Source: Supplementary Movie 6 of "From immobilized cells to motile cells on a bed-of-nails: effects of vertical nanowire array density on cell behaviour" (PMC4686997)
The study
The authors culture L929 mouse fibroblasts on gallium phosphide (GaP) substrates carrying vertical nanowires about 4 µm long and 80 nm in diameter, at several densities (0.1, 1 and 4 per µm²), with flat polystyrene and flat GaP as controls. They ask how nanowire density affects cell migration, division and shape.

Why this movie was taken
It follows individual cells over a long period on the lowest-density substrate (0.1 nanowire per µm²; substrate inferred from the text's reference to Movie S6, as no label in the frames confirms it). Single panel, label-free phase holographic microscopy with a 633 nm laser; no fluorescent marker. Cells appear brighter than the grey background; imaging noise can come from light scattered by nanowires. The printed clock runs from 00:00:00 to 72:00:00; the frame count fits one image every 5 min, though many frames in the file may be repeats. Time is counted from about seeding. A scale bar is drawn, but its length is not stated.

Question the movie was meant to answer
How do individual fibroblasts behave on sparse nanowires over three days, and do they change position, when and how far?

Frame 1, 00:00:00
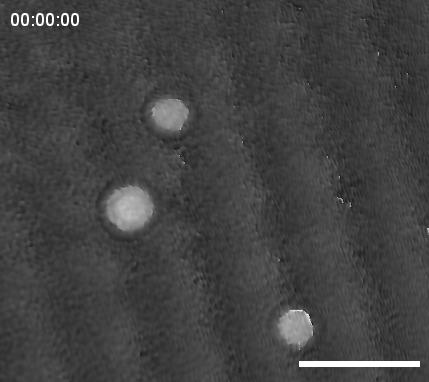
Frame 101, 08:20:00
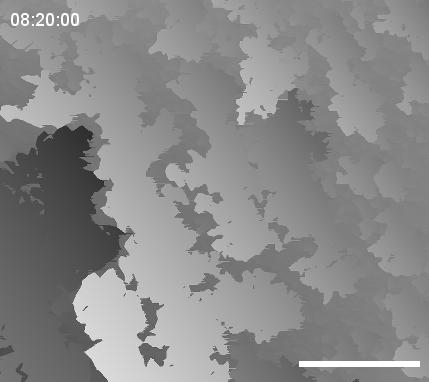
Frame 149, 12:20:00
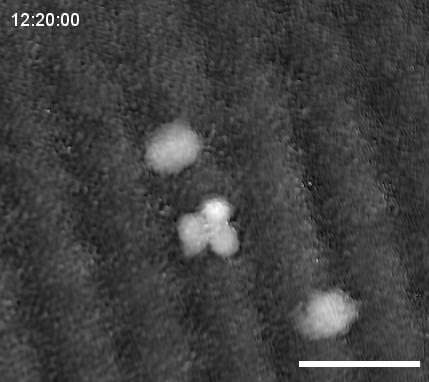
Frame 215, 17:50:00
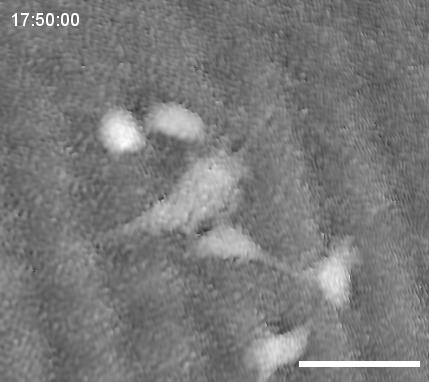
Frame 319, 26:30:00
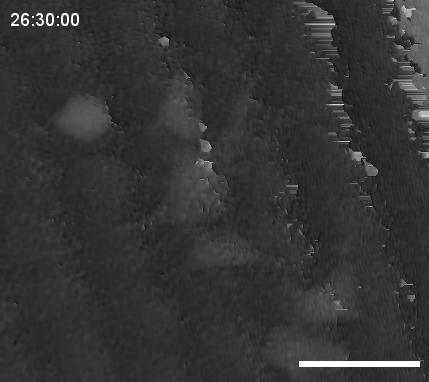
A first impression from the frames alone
Three-lobed mitosis that resolves into one broad and one small cell. Seen: a smooth sphere becomes three joined lobes of similar size by 12:20, then two cells by 12:50 with a phase-signal ratio of about 2.4 (earlier measurement). Established: multipolar spindles can set up several furrows, and a regressed furrow leaves a binucleate cell. Inference: a tripolar attempt with one furrow re-merging. Later divisions also throw extra lobes and still give two cells, so blebbing is a real alternative; the strong inequality and later silence of both products set this one apart.

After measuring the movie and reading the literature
A cell splits in three, ends as two
One unusually large mouse fibroblast on sparse nanowires rounded up, pinched into three nearly equal joined lobes for about a quarter of an hour, and then became two unequal cells, neither of which was seen to divide in the frames sampled over the next 58 hours.

The tests that would settle this (chromatin, spindle poles, nuclei per product) cannot be made on a label-free movie. What follows is one event in one cell.

Most animal cells round up and pinch once into two similar daughters. This founder fibroblast, after about 12 h on the substrate, rounded into a smooth sphere and pinched into a trefoil. It is not a rendering fault of one file: Supplementary Movie 3 shows the same cell with the trefoil in four consecutive 5-min frames.

The lobes are nearly equal. At frame 149 they hold 32, 35 and 33% of the phase signal, stable to threshold and to small shifts of the dividing lines. Ten minutes later the shares are 48, 32 and 20% as the lobes re-merge. Two cells emerge, with a ratio of 2.0-2.7 in five frames and a median of 2.75 by another segmentation. Merging two equal lobes of three predicts 2.0, so the fit is rough. Four other divisions gave 1.0-1.4 in three and 1.85 in one, so the inequality exceeds the few I measured, but not by far.

The founder was large: 1.6-2 times the other two at seeding and about 1.4-1.6 times near mitosis. Polyploid cells often build multipolar spindles (established knowledge; ploidy not measured here). Neither product divided in sampled frames over the next 58 h, and the small one became granular, while other founders' progeny kept dividing.

The best reading, at 55%, is a three-way division in which one furrow failed. Several results count against it. The deepest valley at frame 149 lies between the lobes I believe merged. Three later divisions in this movie also show an extra lobe and end as two cells; those lobes look smaller and less stable, but by eye, and their mass was not measured. A large bleb or an unequal bipolar division therefore remains a serious rival.

A screen of Movies 1-4 found no second trefoil, but caught only one of two sampled frames of the known one, so absence elsewhere is weak evidence. Movie 7 has one ambiguous giant-cell figure. Nothing here tests whether nanowires matter, and in Fig. 9 multinuclear cells at this density are no commoner than on flat GaP.

The paper does not describe the event; Fig. 4 follows the neighbour and skips the trefoil. It counts nuclear abnormalities at 96 h and suggests hindered cytokinesis. Multipolar mitosis whose product number differs from pole number is known in labelled transformed cells, and failed division on nanowires was reported by the same group (abstract). This is one more case of a known kind.

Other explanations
(1) Bipolar division with one large polar bleb or an unequal bipolar division, about 28%. For: extra lobes appear in three later divisions (frames 393-399, 403-405, 557-571), each ending as two cells, and the first of these gave only 1.39:1. Against: those lobes look smaller and shift between frames, but this is by eye; their phase mass was not measured, which is the missing comparison (call budget used). (2) Three completed daughters, two of which fused soon after, about 10%. For: deep left-top valley. Against: lobes still joined at the centre, no separate third cell seen. (3) A third daughter hidden under a neighbour, about 5%. Against: none emerges later in sampled frames. (4) Reconstruction artefact, about 1%: the event is in two separately rendered movies (of the same recording) and several frames. The later silence may be aneuploidy, polyploid arrest, pinning, illness or chance; one cell cannot separate these.

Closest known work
Nearest opened: PMC2289843 (passages only). Same: live multipolar mitoses in transformed cells where product number need not match pole number (a tetrapolar metaphase giving three nuclei, a tripolar one four). Different: chromatin label, human cells, no nanowires, no phase-mass of lobes. What is left as new is one unlabelled case in L929 with three equal lobes and two unequal products. Abstracts or openings only, not opened: PMC4282547 (same group, fibroblasts on nanowires, failed cell division on long nanowires; whether it shows a tripolar figure not checked); PMC13325660 (spontaneous multipolar mitosis with polyploid or chromosomally variable progeny); PMC4910772 (live imaging of binucleated cells induced by carbon nanotubes); PMC3071733 (fate of chrysotile-induced multipolar mitosis); PMC5438690 (unsuccessful mitosis and binucleation in spheroids).

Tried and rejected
Seeded watershed of the lobes at 147-151 put boundaries in visibly wrong places (0.56 / 0.29 / 0.15 at frame 149) and was replaced by a nearest-centre split. Whole-image segmentation merged the broad product with its upper neighbour in many frames, so it was not used for product ratios. A first survey of the other movies returned nothing and was rerun in a lighter form; its other hits were flat spread cells or track-overlay remnants. A solidity screen of the main movie also flagged ordinary divisions and edge artefacts, so was not used as a count. Absolute mass over time was dropped because the display is rescaled per frame. Movie 7's giant-cell figure was not counted because one of its lobes was a separate round body for hours beforehand. Not done: phase mass of the extra lobes in the three later divisions; opening Movie 5 and PMC4282547.

